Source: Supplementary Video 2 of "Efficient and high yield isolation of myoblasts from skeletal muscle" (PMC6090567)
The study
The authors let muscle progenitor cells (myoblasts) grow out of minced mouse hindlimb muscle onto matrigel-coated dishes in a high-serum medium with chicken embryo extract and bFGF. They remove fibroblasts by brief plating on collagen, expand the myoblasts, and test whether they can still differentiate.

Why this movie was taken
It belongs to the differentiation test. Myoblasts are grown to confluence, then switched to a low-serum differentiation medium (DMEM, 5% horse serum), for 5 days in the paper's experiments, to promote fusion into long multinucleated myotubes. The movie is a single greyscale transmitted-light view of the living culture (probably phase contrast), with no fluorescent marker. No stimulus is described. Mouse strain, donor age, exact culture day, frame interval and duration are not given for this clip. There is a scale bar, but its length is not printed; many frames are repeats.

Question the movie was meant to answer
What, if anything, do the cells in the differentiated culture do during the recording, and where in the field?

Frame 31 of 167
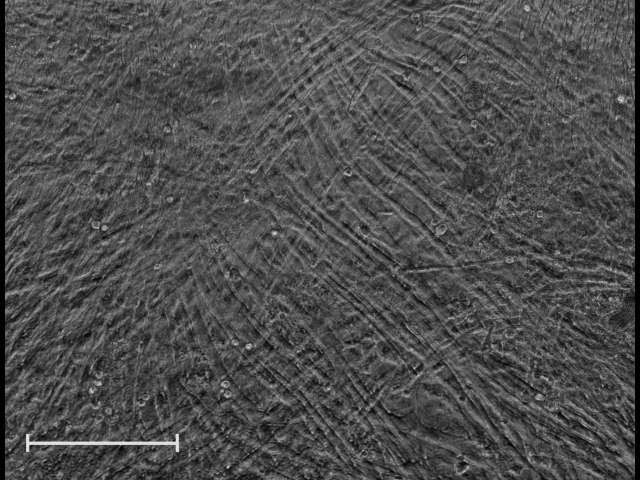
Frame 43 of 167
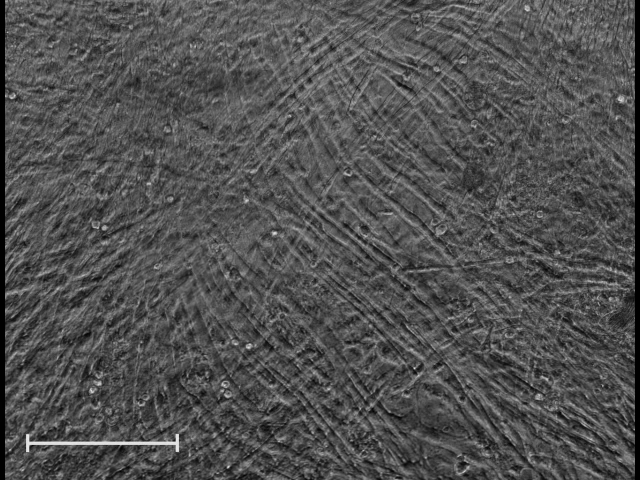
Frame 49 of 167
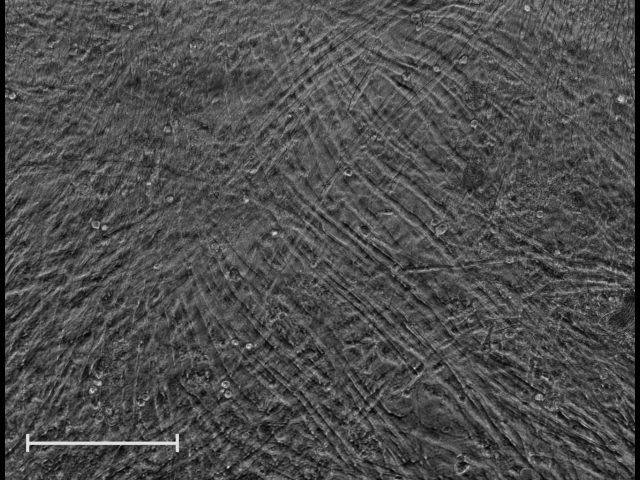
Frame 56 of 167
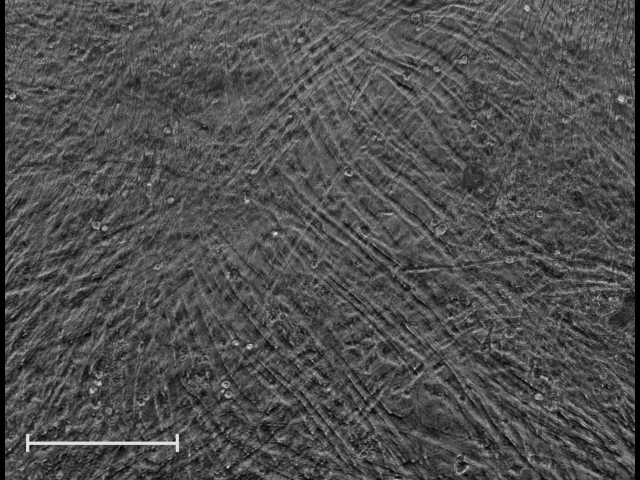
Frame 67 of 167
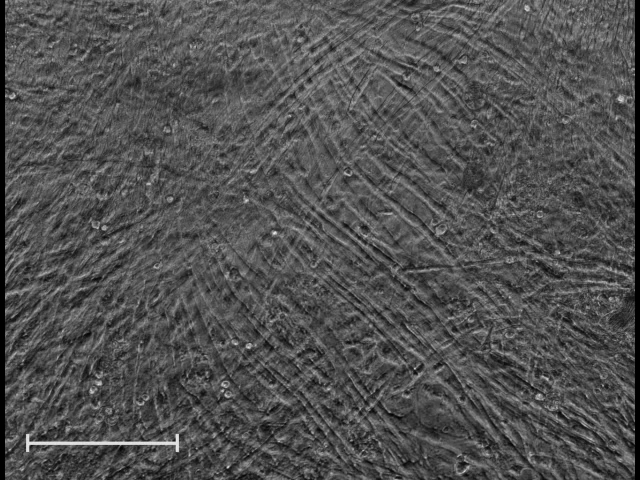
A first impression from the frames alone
Two groups of myotubes share the rhythm but contract in a repeated order, left group first. Seen: in three cycles the left-hand cells slide along their length while the diagonal bundle is still unshortened (frames 31, 85, 145). One distinct image later the left has mostly recoiled and the two ends of the diagonal bundle approach each other (frames 37, 91, 151). Release is staggered too: at frame 109 the left has nearly recovered while the diagonal keeps more than half its shortening. Known: spikes in other mouse myotube cultures cross the sheet at about 0.6-1.1 m/s, and published work describes sodium and calcium currents behind repetitive firing (PMC6190753). Inference: an image-long lag may be longer than conduction would give. That would leave coupled pacemakers, slow contraction kinetics, or one group exciting the other by stretch. Real time is unknown, so the conduction comparison is provisional.

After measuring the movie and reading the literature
Left muscle cells move before the diagonal bundle
In one dish of mouse muscle cells twitching on their own, cells on the left moved before a diagonal bundle in all five beats (of eight) where the order could be read, but the movie is too slow to tell a delayed start from a slower twitch.

What is missing comes first. No fast imaging, cutting or channel block exists for this culture, and the other movie has no beating cells in the frames viewed, so cause cannot be tested and the result rests on eight beats in one field. The one test of delayed onset I could run gave contradictory answers.

The movie shows mouse myotubes twitching without stimulus. Its 167 frames hold about 27 distinct images. The supplement gives 10 frames per second, so an image step is probably 100 ms and the rate near three beats a second (inferred).

The observation holds. Two trackers, one checked against a known shift, measured sub-pixel to one-pixel movement. In five of eight beats the order can be read, and the left leads in all five. The strict version, left recoiling while the diagonal still shortens, appears in three of eight: images 36/42, 90/96 and 150/156, exactly the first reader's cycles. It fails in 72/78, where the left leads but has not recoiled. In 108/114 order is read from release. Three beats offer only one active image. Five of five is p = 0.06 on a coin-flip null. Early and late patterns correlate weakly and have separate strain maps, so one patch dragging its surroundings is unlikely; codec refresh is excluded.

One detail in the original note is too strong: the diagonal is not wholly unshortened early. Its middle has shortened by 0.09-0.24 px against a rest SD of 0.04.

The interpretation is partly supported. A shared rhythm and an order of movement are seen. A delay of excitation is not. For the long diagonal span a delay of about half an image fits better (chi2 76 against 85); for the middle of the same bundle no delay fits best (105 against 115), and all these fits are poor. Different twitch speeds are therefore my preferred but untested explanation. A lingering diagonal residual in five of eight post-beat images favours it; its absence in the other three, notably image 66, does not. Stretch excitation has no support: the diagonal never lengthens beyond noise first.

The conduction comparison needs correcting. PMC6190753, the nearest paper opened, found about 0.2 m/s across the sheet; 0.5-1.1 m/s applied inside single tissue pieces, and direction reversed between spikes. Twitch kinetics by image analysis are also in print.

The source text, all four figures and the supplementary document report spontaneous beating but no timing. What is left as new is a left-first mechanical order in one field: a modest extension. Imaging calcium and motion together at 100 frames per second or more over both groups would decide.

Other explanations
1. True onset delay of tens of ms between coupled groups (slow electrical link, coupled pacemakers, left-side pacemaker): about 25%. For: long-span fit prefers 0.45-0.6 image; diagonal at baseline in f36 and f72 while the left has moved. Against: mid-span fit prefers zero lag; slight diagonal shortening at f90 and f150. Untested by perturbation.

2. Stretch from the left triggering the diagonal: about 4%. Against: no diagonal lengthening before its contraction (0.00, -0.02, 0.33, 0.12 px against rest SD 0.084). An earlier apparent lengthening in a check was only an offset from a reference that included post-beat images.

3. One contracting region with passive neighbours: about 5%. Against: separate strain maps and weakly correlated patterns. Left displacement in f78 could still be passive pull by the diagonal.

4. Codec, drift or focus artefact: about 2%. Against: identical fields on transitional and settled frames, quiet upper-right control, two trackers.

5. Independent oscillators aligned by chance: about 4%. Against: no beat with reversed order and intervals varying from 2.5 to 3.9 images; only eight beats, so not excluded.

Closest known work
Nearest: PMC6190753 (opened, passages and results). Primary mouse myotubes on a high-density electrode array. Same: spontaneous sheet-wide synchrony with a spatial order inside each event. Differs: electrical; 12-21 ms across a 3.85 x 2.1 mm chip at about 0.2 m/s, with 0.5-1.1 m/s inside individual tissue pieces (the first reader applied the faster figure to the sheet); order reversed between spikes.

PMC5095645 (opened, passages): rat myotubes, near-synchronous bursts at 150-200 cm/s, inferred electrical coupling. Differs: no mechanics.

PMC10427763 (opened, passages): mouse myotubes, PIV at 20 ms/frame, acceleration and relaxation times that change with training. Differs: light-driven single myotubes.

Left as new: only a mechanical left-first order between two groups in a spontaneous beat, in one field, 5 of 8 beats. Ten searches returned no such report, in open titles and abstracts only.

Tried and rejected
Global frame difference cannot separate groups. Blend test was inconclusive because of compression noise, so settled frames were used. Phase correlation failed on a library argument. Half-Gaussian pulse model: shallow minima, parameters at floors. Gamma model: delay and common onset not separated. Refit with a cleaner rest reference: contradictory between diagonal spans, all fits poor. My earlier claim that the left peaks about 0.45 image (45 ms) before the diagonal is withdrawn as a measurement: it came from these fits. My earlier D rest SD of 0.18 was inflated by post-beat images; the cleaner value 0.084 used rest images chosen after seeing the traces, so it may be optimistic. Left direction and ROIs were also chosen from this movie; leave-one-beat-out templates and 60 ROI combinations reduce that concern but do not remove it.

